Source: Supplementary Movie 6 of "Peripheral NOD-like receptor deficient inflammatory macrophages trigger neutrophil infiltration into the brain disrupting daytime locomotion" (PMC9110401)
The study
The authors use larval zebrafish carrying a null mutation in nlrc3l, a NOD-like receptor gene, to ask whether misregulated macrophages affect the brain and everyday swimming. Earlier work showed that these mutants have inappropriately activated macrophages, systemic inflammation and no microglia.

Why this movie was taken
It is the mutant half of a pair (the other movie is a wild-type sibling) recording spontaneous brain activity in a live larva with no stimulus given. The fish is an nlrc3l-/- larva at 6 days post-fertilization (dpf). Neurons throughout the brain express the calcium indicator elavl3:GCaMP6s (green, brighter when intracellular calcium is higher; brightness can also depend on how much indicator a cell makes). Single panel: one confocal optical slice, 40x objective, 1 image per second; printed clock 00:00 to 04:59 (min:s), played at 30 frames per second. White outlines mark the telencephalon (tele) and diencephalon (dien). Two diencephalic focal planes were imaged in the study; which one this is is not stated. Scale bar 25 µm.

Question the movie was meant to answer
What are the calcium levels and spontaneous calcium activity in the outlined telencephalon and diencephalon of this mutant?

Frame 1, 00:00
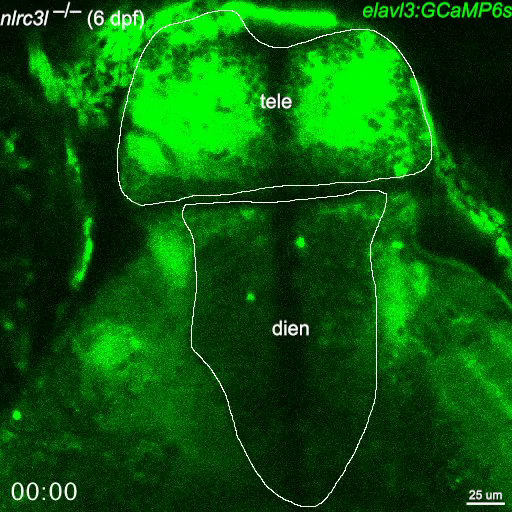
This is the forebrain of a living larva, whose neurons signal by firing: voltage-gated channels and synaptic receptors admit calcium, GCaMP6s binds it and brightens, then pumps and exchangers clear it. GCaMP6s is slow, so a brief burst should glow for a second or more, long enough to be caught at one image per second. The telencephalon integrates olfactory and other inputs; the diencephalon includes thalamic and hypothalamic circuits that relay sensation and govern internal state and locomotion. Earlier work showed that this mutant lacks microglia and has activated macrophages and systemic inflammation, so the recording asks whether spontaneous activity in these circuits is altered.

At the start, the two regions differ sharply. Both telencephalic lobes glow intensely in their cores, probably dense neuropil, while cell bodies around them appear as rings with dark centres, as expected when the indicator is kept out of nuclei. The diencephalon is dim on both sides of a darker midline, apart from two isolated bright spots the size of small cell bodies, perhaps neurons with high calcium. One frame cannot separate resting calcium from indicator abundance or depth, and the telencephalic cores look saturated, which could hide further rises. Activity itself must be judged from changes over time.

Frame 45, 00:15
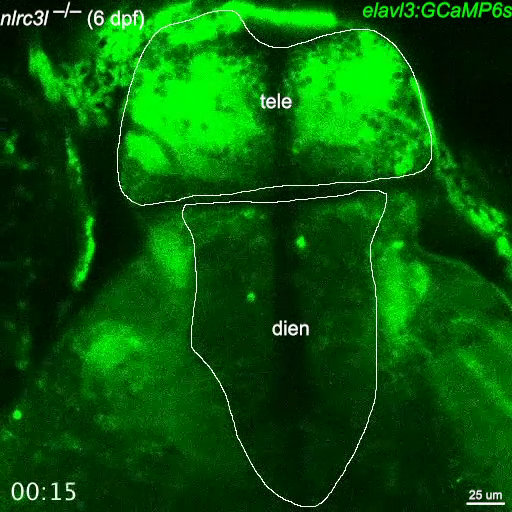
Telencephalic neurons are changing their calcium within seconds, while the diencephalon stays quiet. A cell at the caudal-medial edge of one lobe, dim at the start, glows as a ring around a dark nucleus by 00:08 and has mostly faded by 00:15. That rise and fall fits a short burst of firing: calcium enters, GCaMP6s brightens, and pumps and exchangers then clear it. The neuropil core of the same lobe also loses brightness along its caudal and medial parts, and the other lobe dims slightly. This probably reflects less synaptic and dendritic calcium after a more active moment, so the signal is not purely fixed indicator abundance. New fibre-like streaks at that lobe's lateral edge mean a slight focal shift could contribute.

The diencephalon shows no comparable transient. Its two bright cells stay lit throughout, which suggests sustained high calcium or heavy indicator expression rather than repeated brief firing.

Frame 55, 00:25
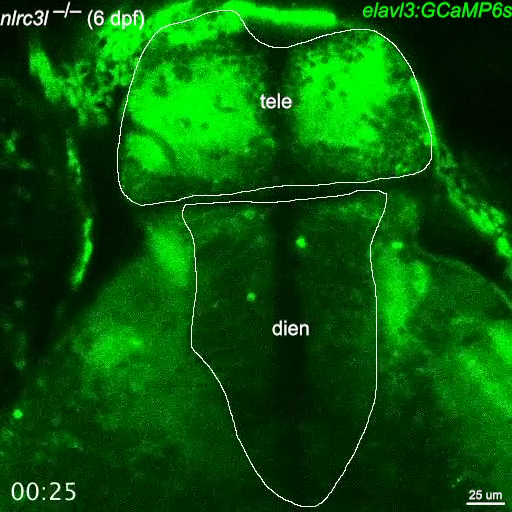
Individual neurons keep firing brief, separate bursts, and these remain telencephalic or lie just outside the diencephalic outline. By 00:18 a cell beside the rostral corner of the diencephalon glows as a ring around its dark nucleus. By 00:20 a second lights up at the caudal-medial edge of the telencephalic lobe opposite the one that held the earlier active cell. Both rise within a second or two and fade over about five, as expected when a burst lets calcium in quickly and pumps and slow GCaMP6s unbinding return it to baseline.

Medial neuropil in both lobes dips together to a low at 00:17 and is bright again by 00:21, probably from renewed synaptic input that the two lobes share. This reversal argues against bleaching, although the fibre-like streaks at one lobe's lateral edge have faded, so a small focal shift may contribute. A cell cluster at that lobe's caudal-lateral corner also dims.

The diencephalon shows no clear transient, and its two bright cells remain steadily lit. Outside the outline, a diffuse patch far lateral to it, probably midbrain neuropil, brightens abruptly at 00:25, so activity is not confined to the telencephalon.

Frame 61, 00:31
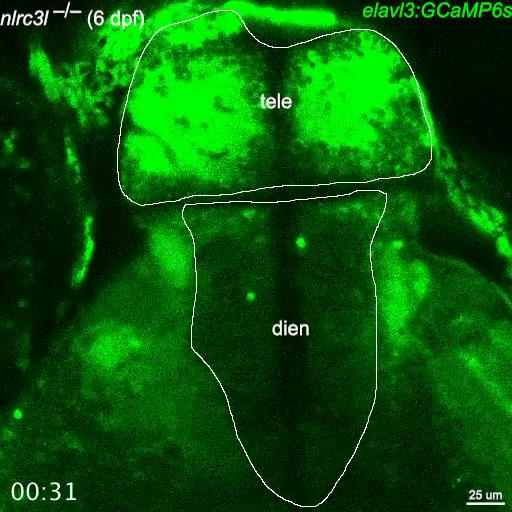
Both telencephalic lobes are entering a stronger, shared calcium rise, probably because many neurons and their dendrites are receiving synaptic drive together. Medial neuropil first sinks in both lobes to 00:27. From 00:28 the neuropil brightens through the cores, then spreads caudally in one lobe until, by 00:31, it nearly fills the dark band that had separated its caudal-lateral cluster. Some cell-sized shapes stay dark amid this glow, probably nuclei or quieter cells. At that lobe's caudal edge, one small cell brightens from about 00:28 to 00:30 and then fades, as in a brief burst.

Lateral to the diencephalon, tissue on one side brightens while the patch on the other side fades from its 00:25 burst. These opposite changes argue against a simple overall gain in brightness. However, the lobes' caudal-medial borders also change shape, so a small focal shift may contribute, and saturation hides the rise's true size.

The diencephalon does not join in: its background stays low, and its two bright cells remain steady.

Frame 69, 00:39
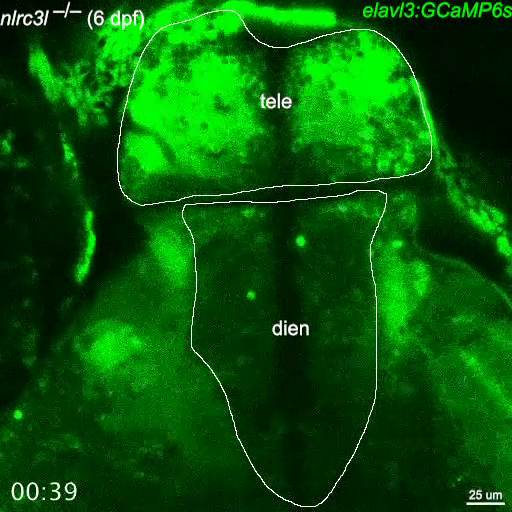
The shared telencephalic calcium rise is subsiding while a different group of cells brightens, so activity appears to be shifting between local populations. In the lobe where the glow had spread caudally, the neuropil fades gradually and the dark band around its caudal-lateral cluster is clear again by 00:38-00:39. This fits weakening synaptic drive, with pumps and exchangers clearing calcium.

In the opposite lobe, cell-sized spots at the caudal-lateral edge start to brighten around 00:32-00:34, are strong by 00:35-00:36 and remain bright at 00:39, while the medial and caudal core dims. Several neighbouring neurons probably fire repeatedly, since a single brief burst would already be fading. However, this lobe's caudal border sharpens at 00:35 and the diencephalic cells shift slightly, so tissue movement may have brought some of these cells into focus.

The diencephalon still shows no clear transient: its background stays low and its two bright cells hold steady.

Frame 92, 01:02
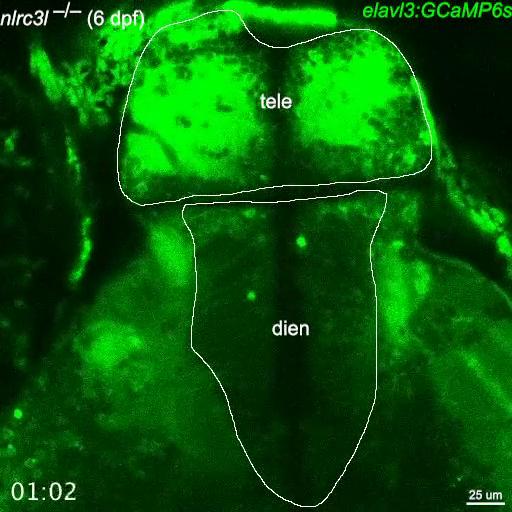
Telencephalic neuropil is entering another shared calcium rise, so the one near 00:31 was not a single event. In the lobe whose medial and caudal core had dimmed, calcium recovers partly by 00:43-00:47, falls back around 00:51-00:54, then climbs from 00:58 until the core is nearly uniformly bright at 01:02. The other lobe reaches its own low at 00:53 and brightens with it, most clearly caudally, between 00:58 and 01:02. Rises in both lobes suggest common synaptic input or coupling across the midline. This time the dark band around that other lobe's caudal-lateral cluster stays visible, so the population recruited probably differs somewhat.

In the first lobe, the caudal-lateral cells that were bright at 00:39 mostly fade by 00:51-00:53, as expected if their firing subsided. Some brighten again by 01:02, as the neuropil beside them rises. Slight changes in tissue outlines mean a focal shift could contribute to both effects.

The diencephalon shows no matching rise: its two bright cells persist above a low background, so the telencephalic surge does not visibly spread there in this plane.

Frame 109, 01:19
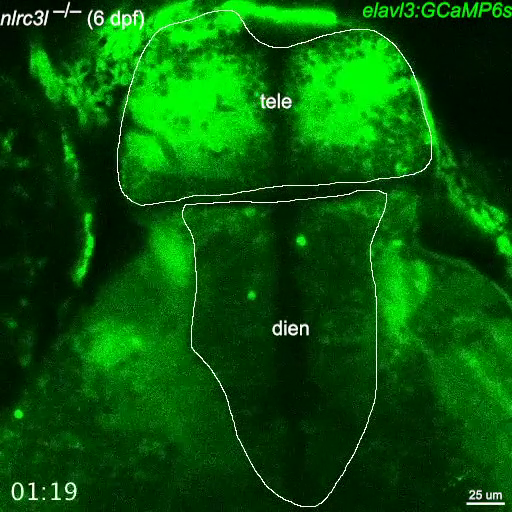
The shared telencephalic calcium rise subsides, and one lobe then recovers before the other, so their coupling is probably incomplete. Both cores stay bright through about 01:08. In the lobe that had become almost uniformly bright, the medial and caudal neuropil then dims to a low at 01:15 and recovers from 01:16 to 01:19. The opposite lobe fades caudally, including its caudal-lateral cluster, and is dimmest at 01:18-01:19. This fits synaptic drive weakening in both lobes and then returning to one, but dark cell shapes in the fading lobe also blur at 01:19, so a focal shift may contribute.

Single neurons fire on their own schedules. Beside the midline, a cell at the caudal-medial edge of the recovering lobe glows as a ring at 01:05, weakens by 01:08 and is gone by 01:11, like a brief burst. It lies about one cell body caudal to the one that fired at 00:08, so it is probably a neighbour. At that lobe's caudal-lateral edge, a cell stays bright from about 01:11 to 01:16 while nearby neuropil is low, then weakens.

The diencephalon shows no clear transient, even as telencephalic activity rises and falls.

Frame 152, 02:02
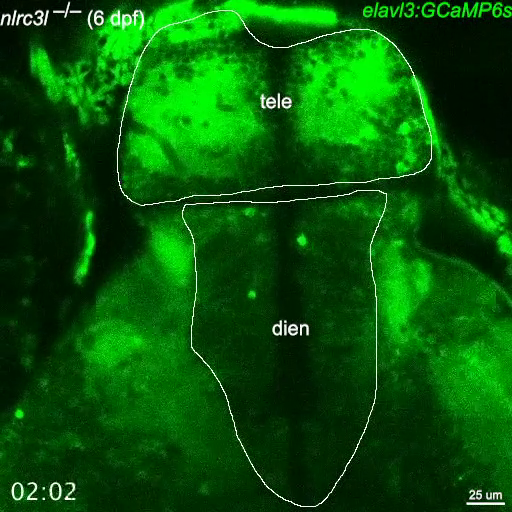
Neurons at the caudal-lateral edge of one telencephalic lobe are becoming more active, cell by cell: this is the lobe whose neuropil recovered at 01:19. One glows as a ring at 01:26, is dim at 01:41 and 01:48, glows again at 01:55 and is dark by 02:02, which fits separate bursts. A neighbour brightens by 01:33 and is still bright at 02:02, so it probably fires repeatedly. Others farther rostrally join by 02:02. Because adjacent cells change at different times, firing explains them better than the focal shift suspected near 00:35.

The midline cell seen at 01:05 fires twice more. It glows weakly at 01:27-01:30 and strongly from 01:40, with a thin streak running rostrally that may be its neurite filling with calcium. Both are gone by 01:47. Each burst comes while its lobe's neuropil is bright.

Neuropil in both lobes is bright at 01:26, lower at 01:33, high again at 01:41 and weaker by 02:02, just as the edge cells are brightest, so population input and these neurons' firing are partly independent. The diencephalon remains low, with only faint, diffuse rises near 01:38 and 02:02. Lateral to it, one patch brightens abruptly at 01:47, 01:52 and 02:02, each time for a few seconds, as repeated bursts would.

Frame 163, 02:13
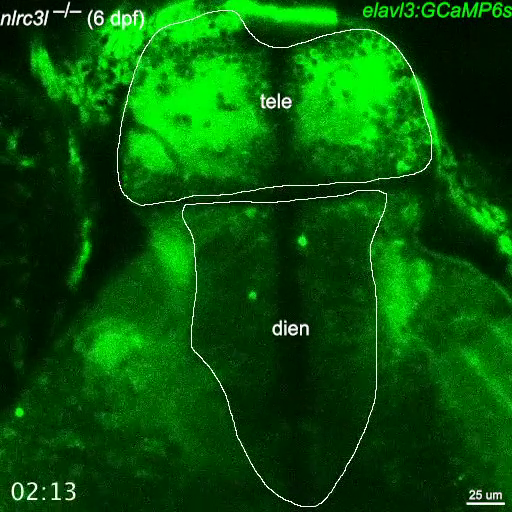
A neuron beside the midline fires in step with its lobe's synaptic drive. It glows as a ring around a dark nucleus at 02:06, is clearest at 02:07, weakens by 02:09 and is nearly gone by 02:13, which fits a brief burst followed by calcium clearance. It sits where the 00:08 burst occurred, about one cell body rostral to the cell active at 01:05 and 01:41, so two adjacent midline neurons are probably at work. Neuropil in its lobe peaks around 02:07, then fades caudally and medially by 02:11-02:13. Both midline neurons have burst when neuropil was bright, so they probably share that input, although one often fires without the other.

Some lateral neurons are falling quiet: the rostral members dim by 02:13, while the most caudal one stays bright. The opposite lobe's medial neuropil rises and falls with its partner's, also peaking near 02:07, but its caudal part brightens only around 02:10. Common drive is therefore likely medially, with the caudal part timed separately. Tissue outlines outside the brain shift slightly, so focus may contribute to the lateral dimming.

The diencephalon still shows no clear transient, and its two bright cells hold steady.

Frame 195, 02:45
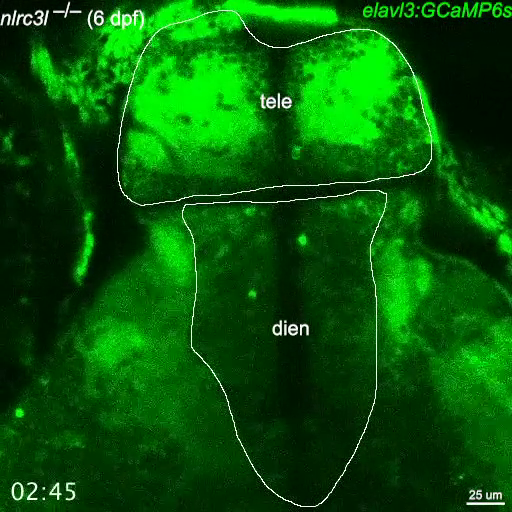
Part of the diencephalon now shows a brief calcium transient, its first distinct activity. At 02:43, between one image and the next, several small cells and surrounding tissue in the rostral-lateral diencephalon on one side brighten by about a quarter. The signal fades back over about five seconds, as expected after a short burst of firing. Tissue lateral to that side brightens with it, while the other half barely changes, so this is probably a local circuit event rather than a focal shift. The two bright diencephalic cells stay steady.

One second later, telencephalic neuropil in the lobe with the midline cells rises abruptly, the other lobe's more gently. The caudal midline cell, last active at 01:41, reappears as a ring at 02:44-02:46, again with bright neuropil. The close timing suggests linked drive between the diencephalon and telencephalon, but one event cannot show direction or causation.

Before this, the lobe's neuropil dips around 02:27-02:30, recovers by 02:35 and dips again at 02:41-02:43. Its caudal-lateral neurons appear as rings from about 02:24, are strongest at 02:29-02:34 and are nearly gone at 02:45. They are thus active mainly around the first dip, although neither inhibition nor any other link between the two groups is visible here. The opposite lobe's caudal part and caudal-lateral cluster remain dim.

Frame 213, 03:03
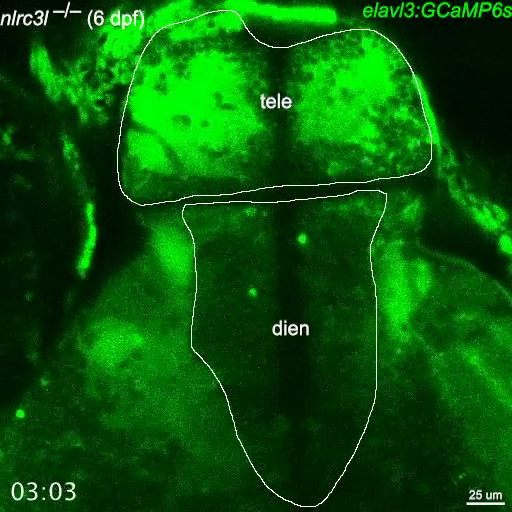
Synaptic drive weakens in the lobe with the midline cells while scattered neurons at its edges take over. The caudal midline cell's ring is gone by 02:48. Caudal and medial neuropil dims with it, returns briefly at 02:52-02:53 and is low again through 03:03. Caudal-lateral rings reappear by 02:48, one of the most caudal is bright by 02:54, and several remain lit at 03:03. A separate cell at the caudal edge glows at 03:00 and is weaker by 03:03, like a brief burst. These neurons do not all switch together, so local inputs probably recruit them separately.

In the opposite lobe, medial neuropil also recovers by 02:53 but then stays up, and the caudal core and caudal-lateral cluster brighten gradually to 03:03, so each lobe probably receives partly independent drive. Tissue near the brain shifts around 02:48, so focus may contribute to the first changes, but less readily to the later, staggered ones.

The one-sided diencephalic transient has faded by 02:48, and only a much weaker rise follows near 02:53-02:55. Its two bright cells hold steady, which sets them apart from cells that brighten and recover within seconds.

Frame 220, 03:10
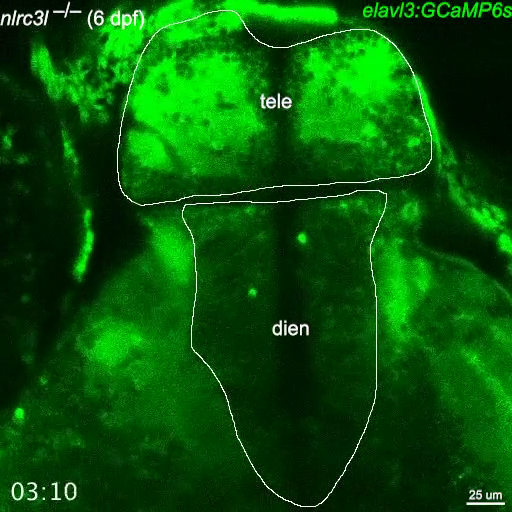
Both telencephalic lobes lose calcium together, as expected when a shared synaptic drive weakens and calcium is cleared. Medial neuropil in each falls steadily from 03:03 to about 03:09-03:10, and the caudal part of the lobe that was strong at 03:03 fades with it. A ring-shaped cell stands out at that lobe's caudal edge from 03:07, either firing or simply unmasked as the surrounding glow falls. In the partner lobe, the rostral-lateral core stays intensely bright while medial neuropil reaches one of its lowest levels so far, so drive within that lobe is uneven.

The partner lobe's caudal-lateral neurons continue to fire in turn. One near the caudal edge glows as a ring at 03:04-03:05 and is gone by 03:07, which fits a brief burst; others farther rostrally and laterally stay lit through 03:10. The caudal-edge cell seen at 03:00 also fades.

Small diencephalic cells along the rostral border look clearer from 03:07, but faint streaks also emerge nearby and surrounding tissue shifts, so focus could explain this. The two bright diencephalic cells remain steady, without a clear transient.

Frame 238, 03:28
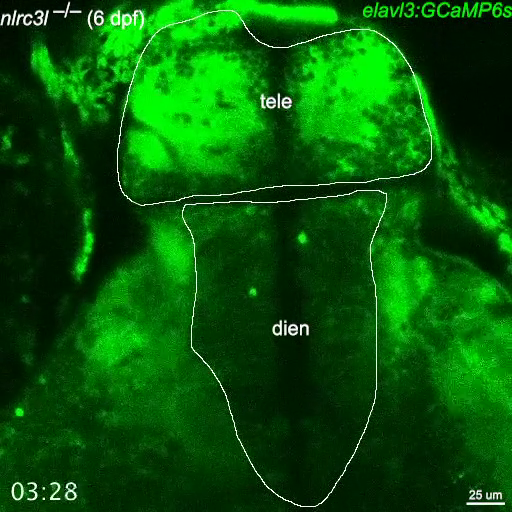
Both telencephalic lobes enter another shared calcium rise, starting in the same second, and one then recruits neurons at its edge. Medial neuropil steps up in both at 03:12, is strongest around 03:19-03:22, then weakens by 03:27, more deeply in the lobe with the midline cells. A common start with unequal decline fits shared synaptic drive that each lobe sustains differently.

Caudal-lateral neurons glow at 03:16-03:19 while their own lobe's neuropil is rising, so they are not active only when that neuropil is low. At 03:28 a new cluster lights at that lobe's caudal edge as the neuropil ebbs, probably neighbouring cells firing together. The midline cells show at most a faint glow near 03:19 despite the bright neuropil, so that input does not always drive them.

Tissue lateral to the diencephalon also brightens: one patch does so for several seconds from 03:16 and more strongly at 03:28, when the other side joins it. A rise within one second fits a local burst better than slow drift. The diencephalon shows no clear transient: its rostral-border cells fade slightly and its two bright cells persist.

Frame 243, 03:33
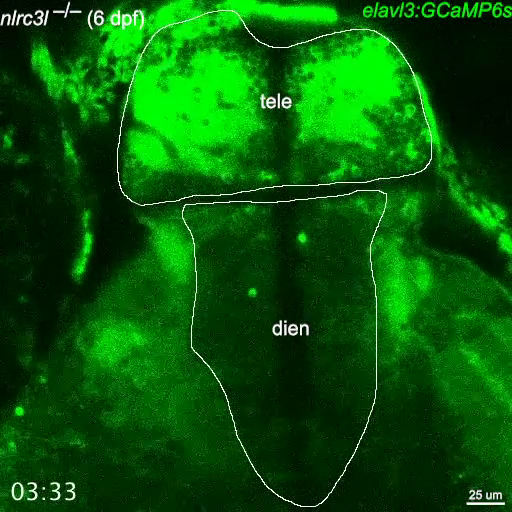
Both telencephalic lobes surge again within a few seconds, and neurons along their caudal edges fire with them. Medial neuropil in the opposite lobe rises at 03:29, with its caudal part brightening strongly. In the lobe with the midline cells, neuropil that was ebbing at 03:28 climbs from 03:29 and is almost uniformly bright by 03:31-03:33. Shared synaptic drive would explain the near-simultaneous rise.

The caudal-edge burst spreads from one side to the other. The cluster that lit at 03:28 is strongest at 03:30; a small group at the opposite lobe's caudal-medial edge and a fainter patch at the midline between them follow at 03:29 and peak around 03:30-03:31. All three then start to fade, which suggests a brief, coordinated burst across both lobes. Fibre-like streaks emerge lateral to the diencephalon over the same seconds, but fixed features in the lobes stay sharp while the three groups appear, so firing explains them better than a focal shift.

The diencephalon shows no matching rise, and its two bright cells hold steady.

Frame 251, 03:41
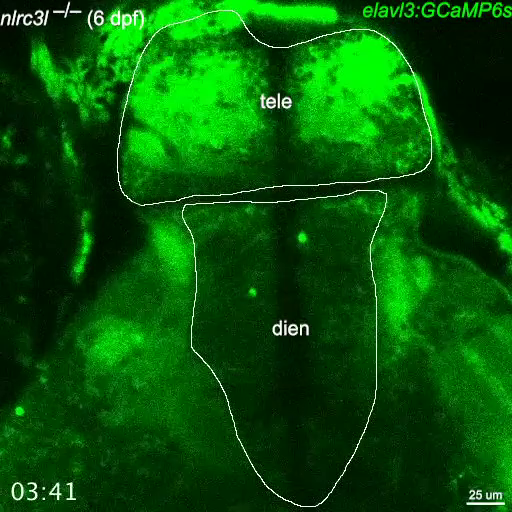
Both telencephalic lobes come down from their shared calcium surge, probably as common synaptic drive weakens and pumps and exchangers clear calcium. In the lobe with the midline cells, medial neuropil drops by 03:35, recovers partly at 03:37-03:39 and falls again by 03:41; the opposite lobe's medial core stays bright through 03:39 and then fades within two seconds. The rostral-lateral core of the lobe with the midline cells remains intensely bright. Dark cell shapes re-emerge as the surrounding glow falls, and the opposite lobe's caudal-lateral cluster fades too.

The caudal-edge cells fade on both sides over the same seconds. The opposite lobe's group and the midline patch decline smoothly from 03:31 and are near baseline by 03:40; the first cluster holds until about 03:35 and is gone by 03:41. A gradual decline after an abrupt start is what calcium clearance and slow GCaMP6s unbinding would give, so the burst has probably ended. Fine detail in the lobes blurs somewhat around 03:37, so slight movement may add to the fading.

The diencephalon shows no transient during either the surge or its decay; its two bright cells persist.

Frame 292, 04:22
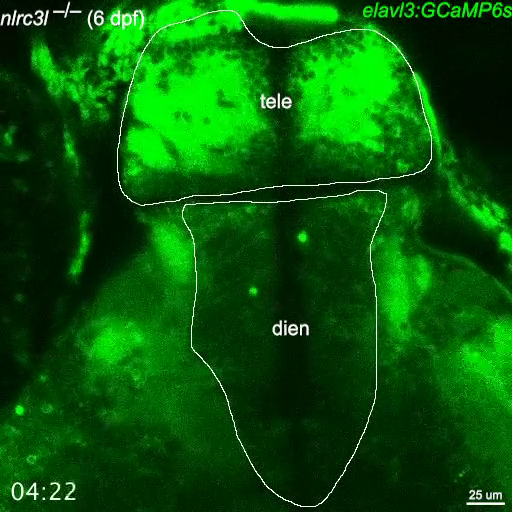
Telencephalic activity dips and surges repeatedly, mostly in both lobes at once, as expected if a shared synaptic drive weakens and returns. Medial neuropil recovers by 03:47, falls to about 04:01, steps up together in both lobes at 04:06, dips again to 04:11 and climbs from 04:12. At 04:22 both rise again, and the core of the lobe with the midline cells brightens strongly. The opposite lobe stays the brighter through the 04:06-04:15 swings, so the shared drive is probably unequal.

The caudal midline cell fires at 03:52-03:55, glowing and then fading over a few seconds, with its lobe's neuropil at an intermediate level. Caudal-lateral neurons of that lobe glow as rings at 04:08-04:15, most clearly around 04:09-04:11, when the core is low, and mostly fade by 04:22. That timing could reflect separate input, but no interaction is visible.

Outside the outlines, a diffuse patch lateral to the diencephalon brightens abruptly at 04:04-04:07 and again at 04:22, and a few cells on the other side appear as rings at 04:22. Rapid rises that decay within seconds fit local bursts. The diencephalon itself shows no clear transient; its two bright cells stay steady.

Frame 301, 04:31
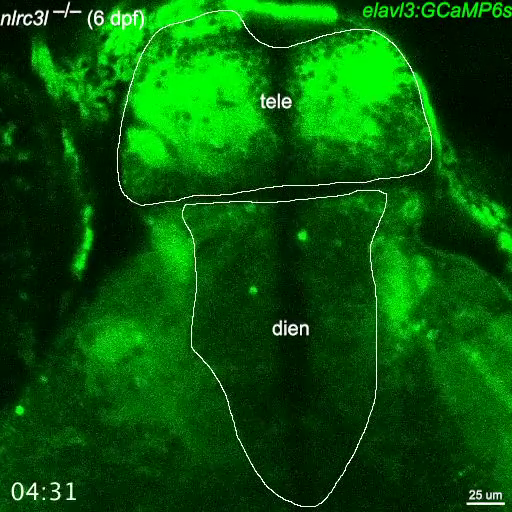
Another shared telencephalic swing plays out within a few seconds, and tissue farther caudally becomes active with it. In the lobe with the midline cells, medial and caudal neuropil dims from 04:23 to a low at 04:27, and caudal-lateral neurons stand out as rings as it falls. At 04:28 medial neuropil brightens in both lobes at once, probably through renewed common synaptic drive. It stays high to 04:30, and drops in both at 04:31, so start and decline coincide this time. The caudal-lateral neurons mostly fade by then, while the rostral-lateral core ends intensely bright, so recruitment is uneven within this lobe.

Outside the outlines, the ring-like cells seen at 04:22 fade, while a small cluster lateral to the diencephalon lights abruptly at 04:28 and remains bright at 04:31. Its sudden start fits a local burst.

The diencephalon brightens faintly and diffusely, by about 5% between 04:25 and 04:30, and a faint spot appears by 04:30. This is much weaker than the local event at 02:43, and glow from active tissue outside the plane could contribute. Its two bright cells hold steady.

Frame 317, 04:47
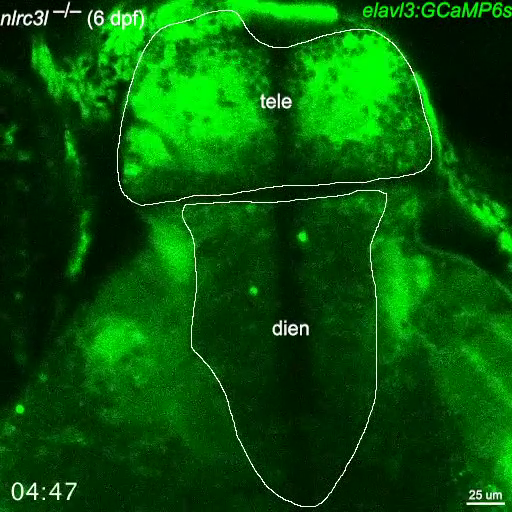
Both telencephalic lobes go through another dip and recovery of synaptic drive, and this time lateral neurons in the lobe with the midline cells keep firing as its neuropil returns. Medial neuropil fades to a low around 04:36-04:39 in both lobes while that lobe's caudal-lateral neurons light up from about 04:34. By 04:42-04:44 the core is bright again, yet several of these neurons still glow as rings, weakening only by 04:47. This overlap, like that at 03:16, argues against strict inhibition of one group by the other.

A different neuron at the caudal border of that core, farther from the midline, glows around a dark nucleus at 04:42-04:44 and has mostly faded by 04:47, consistent with a brief burst. The opposite lobe also peaks around 04:42-04:44, then eases, as a small cell at its caudal-lateral edge brightens.

The diencephalon's faint diffuse glow has subsided by about 04:36, and the lateral cluster seen at 04:31 fades over the same seconds, as calcium clearance after a burst would predict. The diencephalon then stays low, with its two bright cells unchanged.

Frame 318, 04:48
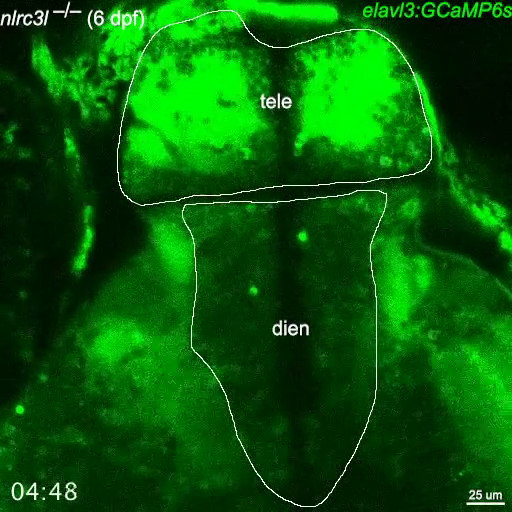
Both telencephalic lobes surge together within a single second, the most abrupt shared rise so far, as expected if common synaptic drive depolarises many neurons and their dendrites at once. At 04:47 both cores were easing; by 04:48 they are almost uniformly bright right up to their medial borders, with saturation hiding the true peak.

Neurons at the edges light up with them. Beside the midline, the ring of the caudal cell returns together with a brighter body just rostral to it, where the 00:08 and 02:07 bursts occurred, so both midline neurons are probably active at once. That supports input shared with their lobe, even though some earlier surges left them dark. A cell at the other lobe's caudal-medial edge also appears, and rings stand out among the caudal-lateral neurons. Meanwhile, the small cell seen at 04:47 at the opposite lobe's caudal-lateral edge fades.

The diencephalon brightens in the same second, weakly and diffusely: about 7% overall and up to 15% in its lateral parts, along with tissue beside it. Dark regions outside the brain do not brighten, so this is not a general gain in signal. Part of it may be light from active neuropil outside the plane. The two bright cells stay steady.

